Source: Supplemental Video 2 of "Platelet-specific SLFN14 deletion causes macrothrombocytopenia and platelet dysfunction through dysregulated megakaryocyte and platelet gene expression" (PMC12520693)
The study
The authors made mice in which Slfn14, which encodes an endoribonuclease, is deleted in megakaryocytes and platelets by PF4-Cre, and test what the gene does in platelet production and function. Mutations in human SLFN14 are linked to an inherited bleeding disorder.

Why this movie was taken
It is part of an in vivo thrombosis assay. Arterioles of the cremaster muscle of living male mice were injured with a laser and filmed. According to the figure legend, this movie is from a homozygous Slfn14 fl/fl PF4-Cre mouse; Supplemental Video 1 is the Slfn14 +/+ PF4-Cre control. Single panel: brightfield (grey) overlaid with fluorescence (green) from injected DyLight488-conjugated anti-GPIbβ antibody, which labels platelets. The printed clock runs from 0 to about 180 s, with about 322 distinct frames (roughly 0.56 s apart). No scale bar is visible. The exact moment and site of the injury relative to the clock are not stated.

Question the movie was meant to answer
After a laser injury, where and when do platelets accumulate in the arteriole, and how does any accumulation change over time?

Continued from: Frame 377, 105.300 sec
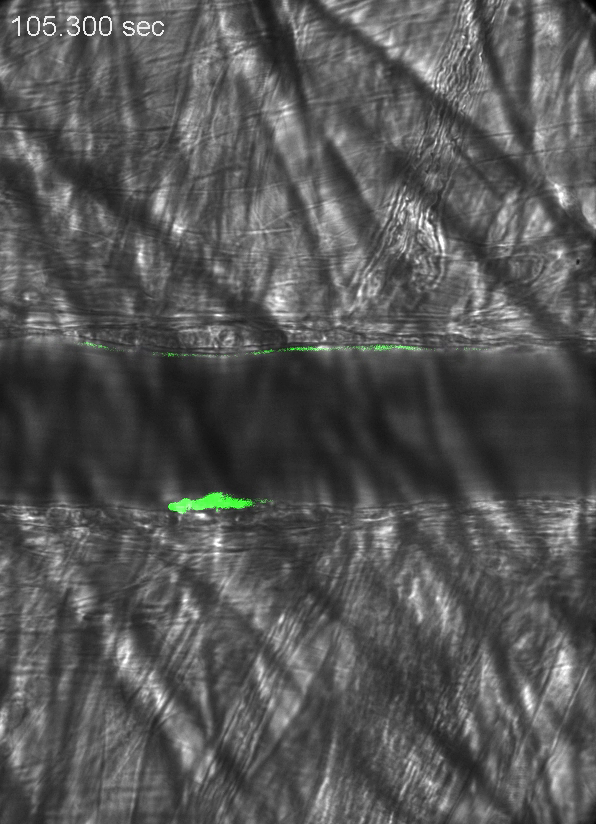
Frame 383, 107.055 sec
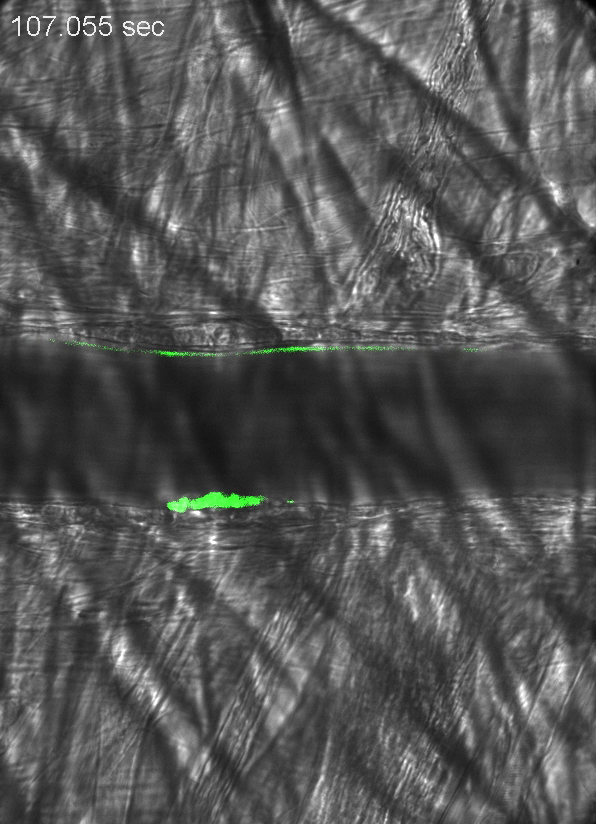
The low platelet remnant is still adding and redistributing platelets at its lee end while its upstream end stays put. At 106.0 s a rounded lobe stands there behind the central peak, having formed within 0.7 s. It may be newly captured platelets or ones dragged off the crest, and this interval is too coarse to tell. By 106.7 s it has flattened into a low downstream extension, most likely because flow is spreading loosely joined platelets along the thrombus.

The mass ends about 15% longer but no taller, with a small platelet cluster detached beyond it. Some platelets were therefore probably shed while others were held, at least briefly, in the lower-shear space close to the wall. Whether this extension lasts longer than earlier ones is untested.

On the opposite wall, label fades, brightens along one stretch, then brightens along another within about a second, which again favours passing platelets over adhesion.

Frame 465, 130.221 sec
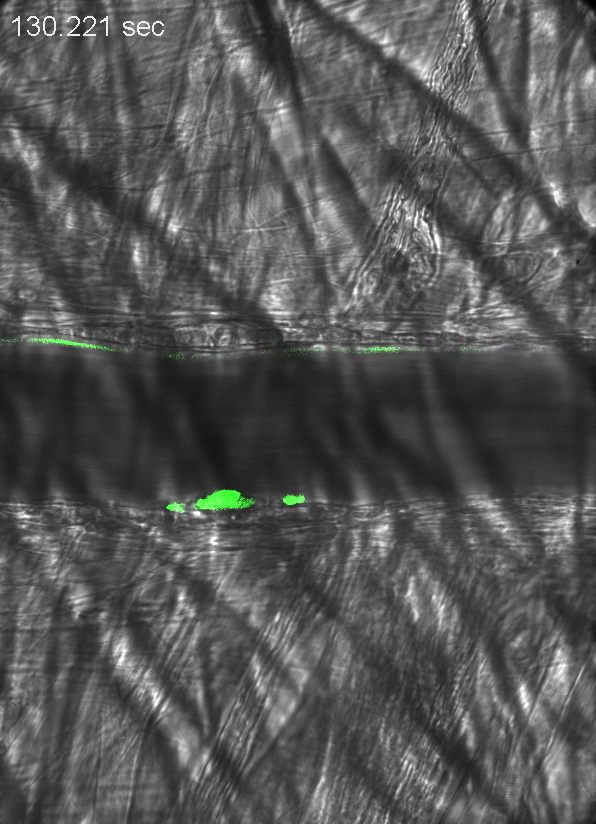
The thrombus is coming apart along the wall: its near-wall layer is losing platelets between the upstream anchor and the main body, while the body keeps turning over. The tail is gone by 110.9 s, returns as a raised lobe at 114.4 s and is lost again. A gap separates the upstream knob from the body at 116.2 s, is bridged briefly by 118.3 s, and reopens at 119.0 s. It narrows at 122.1 s, but from 126.7 s it is clear and the knob is smaller. Flow has probably pulled away the platelets that linked them, though contraction of the body could have helped open the gap. My view that these Slfn14-deleted platelets hold firmly near the wall was therefore too general.

Recruitment continues, and the body ends as a taller, shorter dome. A small patch stays at one wall site upstream from 120.0 to 126.4 s, so platelets can adhere there for at least six seconds, perhaps on disturbed endothelium. Clusters also collect downstream, at almost the same distance beyond the thrombus at 115 to 118 s and again from 128.5 s, enlarging by 130.2 s. They are probably fragments caught on the wall, which suggests a second adhesive patch in the lee. Label on the opposite wall still comes and goes.

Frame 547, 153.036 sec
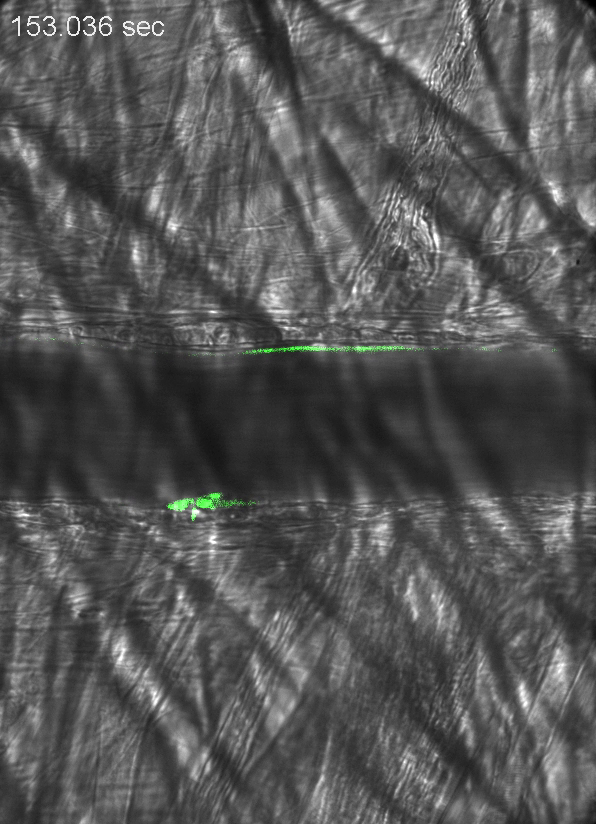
The thrombus has lost most of its main body, leaving two small platelet groups at the injured wall. The downstream cluster stays at the same wall site, shrinking, until about 133.4 s and is gone by 134.1 s, so it was tethered for a few seconds and lost platelets gradually rather than passing as a free embolus. Meanwhile the dome flattens, then lengthens into the lee by 141.5 s with a fragment beyond. A new peak at 146.0 s is mostly gone by 149.2 s, so recruitment continues but gains are still lost within seconds.

The upstream knob, instead of disappearing as its shrinkage suggested, swells and shrinks repeatedly and has nearly closed the gap by 153.0 s. New platelets are probably sticking there, although some may have shifted within the remnant. A cluster also clings to the wall upstream for about three seconds before 153.0 s.

From about 150 s a small spur of label extends outward from the lumen between the groups. It lies against a bright refractile body in the wall that was already visible beneath the thrombus. Platelets may be entering a breach in the wall beside damaged material, but signal from the damaged tissue itself cannot be excluded.

Opposite-wall label still comes and goes without building a deposit.

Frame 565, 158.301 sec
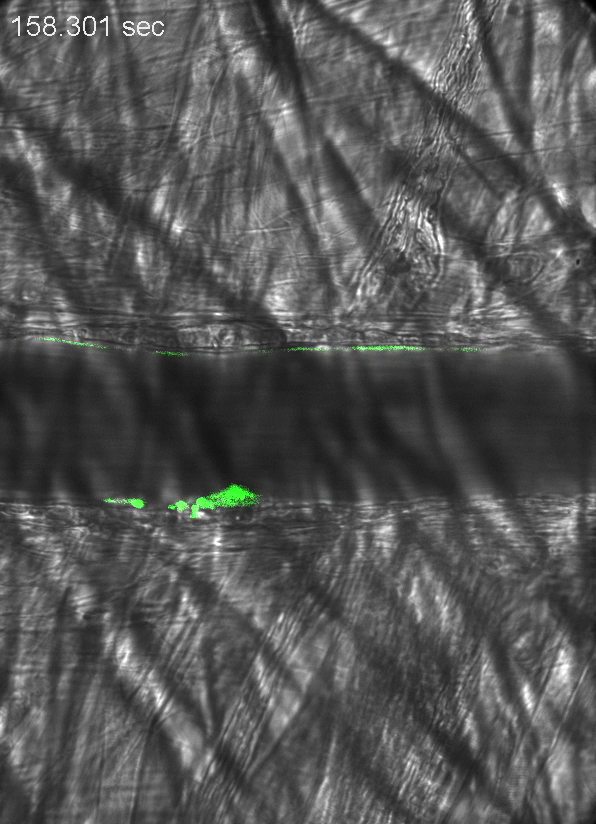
The thrombus is recruiting again, almost two and a half minutes after the injury, and flow is already carrying the new platelets downstream. The gap reopens by 153.7 s as the upstream knob shrinks, so its enlargement was brief. From 153.7 s the downstream group grows into a dome, tallest at 156.5 s, probably because platelets still bound there remain reactive or thrombin is still being made. By 157.2 s the dome has leaned over and spread into the lee; its crest now sits well beyond the older near-wall platelets, joined to them by a slope, an arrangement that preceded the large loss after 82.8 s.

A separate cluster appears on the wall upstream by 155.5 s, close to where the patch held from 120 to 126 s. It stays nearly in place while its labelled area triples, trailing a thin upstream strand. The return of platelets to this stretch suggests a local adhesive patch, perhaps on damaged endothelium.

The outward spur is now thicker and continuous with the thrombus, still lying against the refractile body in the wall. This strengthens the case for platelets lodged in a wall defect, though signal from damaged tissue remains possible.

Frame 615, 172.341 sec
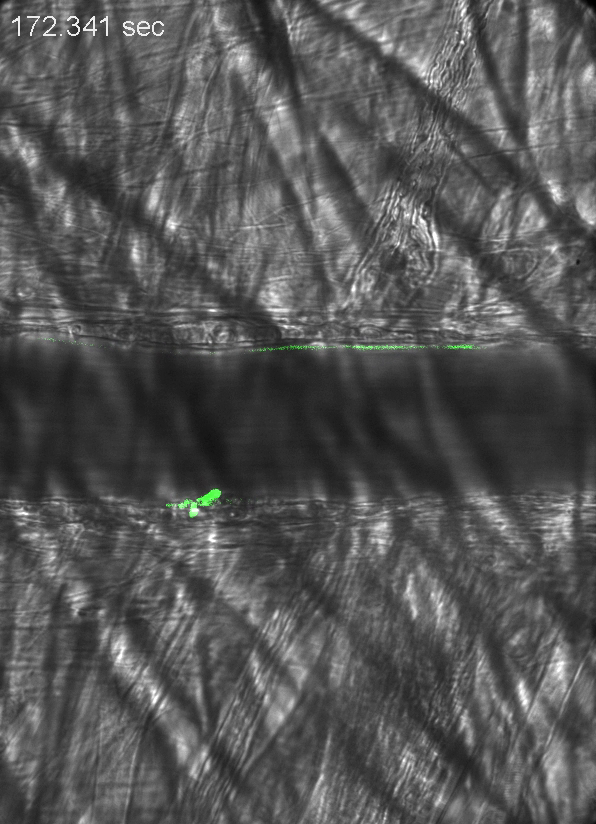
The thrombus sheds its displaced dome within about half a second, leaving a small remnant that holds for about ten seconds before recruiting again. The dome is reduced to a thin scatter of platelets along the lee by 158.7 s, with a small fragment farther along the wall at 159.4 s, so flow probably carried it off as emboli; as after 82.8 s, a crest shifted beyond its near-wall support did not last. Two low platelet groups then persist with little change through 169.9 s, trailed by a faint, broken strand.

The lee group bulges at 170.6 s, and by 171.3 s a dense, sharp-edged lobe leans downstream from it. It appears in less than a second, which favours a clump caught whole or a rapid burst of capture over slow addition. The remnant therefore remains adhesive almost three minutes after injury.

The upstream cluster creeps downstream as it shrinks to a speck by 162.9 s and is gone by 165.0 s, so that adhesion lasted about eight seconds, and its creep suggests platelets rolling or dragged along the wall. The outward spur persists throughout, favouring platelets sheltered in a wall defect over a passing group, though damaged-tissue signal is still possible.

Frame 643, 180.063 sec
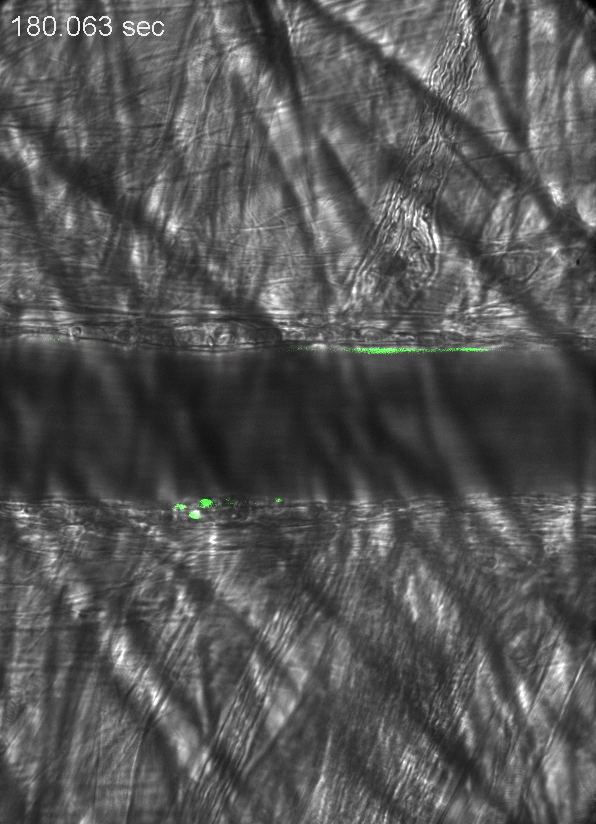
The thrombus loses its last lobe within about three seconds, and the movie ends with only small platelet groups at the injured wall. By 174.1 s the lobe is lower and more diffuse, and by 175.1 s it is gone, so flow probably dispersed it into the lee. Its dense, sharp edge therefore did not mean firm attachment. Two low groups persist, and the lee one becomes slightly larger and rounder by 180.1 s, perhaps through fresh capture. A speck farther along may be a shed fragment.

The outward spur persists but again looks separate from both groups, as it did around 164 s; its link to the lumen comes and goes. This fits platelets sheltered in the wall, or damaged-tissue signal beside the refractile body.

Opposite-wall label flares and fades again, without a lasting deposit.

Over three minutes, these Slfn14-deleted platelets formed a thrombus quickly and kept recruiting, while successive losses removed nearly all of it, and the lumen stayed open. Some shedding is normal in wild-type laser-injury thrombi (PMC6899896), so this course alone does not show that losing Slfn14 makes a thrombus unstable.

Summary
Arteriolar endothelium normally keeps passing platelets quiescent. In other laser-injury studies, capture at the injured wall, thrombin and ADP activation, and integrin αIIbβ3 bridging build a thrombus that shear continually tests. Here, no platelets are on the injured wall at 2.1 s and the first cluster is there at 2.8 s. Slfn14-deleted platelets build a mass reaching about a third of the lumen's width by 13 s and its largest labelled area at about 25 s.

Growth then gives way to turnover: new platelets join the crest and lee, flow probably drags them downstream, and many detach within seconds. Large losses are abrupt: a long tail breaks off at about 34 to 36 s, a lee lobe goes at 54.8 s, and nearly half the remaining area goes between 82.8 and 83.5 s, leaving a low near-wall layer. The remnant regrows repeatedly, splits along the wall from about 116 s, recruits again around 156 and 171 s, and ends as small groups at 180 s. Recruitment thus persists while the mass declines. The lumen remains open.

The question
The movie answers this clearly for this vessel. Platelets accumulate on one wall, at the presumed injury site, from between 2.1 and 2.8 s. Labelled area peaks at about 25 s, falls to half by about 70 s and to a quarter by about 85 s, in steps, and is nearly gone by 180 s. Label on the opposite wall flickers from frame to frame and builds no lasting deposit.

The role of Slfn14 is answered only partly. In the control movie, the thrombus also starts at about 3 s, grows larger (about half the lumen, with over twice the labelled area) and peaks earlier, at about 10 s. It also sheds pieces downstream, losing half its area by about 20 s and three quarters by about 30 to 35 s. Instability is therefore not special to the mutant vessel, whose thrombus is smaller, later to peak and slower to disappear. One vessel of each genotype, with unmatched injury and label strength, cannot show whether the deletion causes these differences. Activation and fibrin are unseen.

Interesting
1. Large losses followed downstream displacement of platelets (54.4, 82.8 and 158.3 s), while the wall-bound layer kept its place. Platelet-to-platelet cohesion may fail before wall adhesion. Confidence is moderate. Stretching and abrupt embolization also occur in a wild-type laser-injury thrombus (PMC10771506), and some shedding is normal in this model (PMC6899896), so this may not depend on Slfn14. Faster imaging with P-selectin and fibrin labels, plus measured shear and ADP-receptor blockade, would test this.

2. From about 150 s to the end, a patch of label extends outside the lumen, against a refractile body in the wall that was visible under the thrombus by about a minute. Platelets may be sheltered in a wall breach, or damaged tissue may be giving the signal. Confidence in its persistence is high, but in its identity low. Three-dimensional imaging with an endothelial label, a second platelet marker, an isotype control and a plasma tracer would separate these.

3. Small clusters return to two wall sites away from the main mass, one upstream (120 to 126 and 155 to 163 s) and one downstream (63 to 69, 115 to 118 and 128 to 133 s). Patches of disturbed endothelium may be catching platelets there. Confidence in the recurrence is moderate and in the cause low. Endothelial activation and von Willebrand factor labels would test it.

4. The walls step outward in less than a second as the first platelets appear, more upstream than downstream, and stay there. That speed, with tissue texture changing across the field, favours tissue movement or refocusing over vessel relaxation. Confidence is moderate. Diameter measured through depth, with sham exposure, would test it.

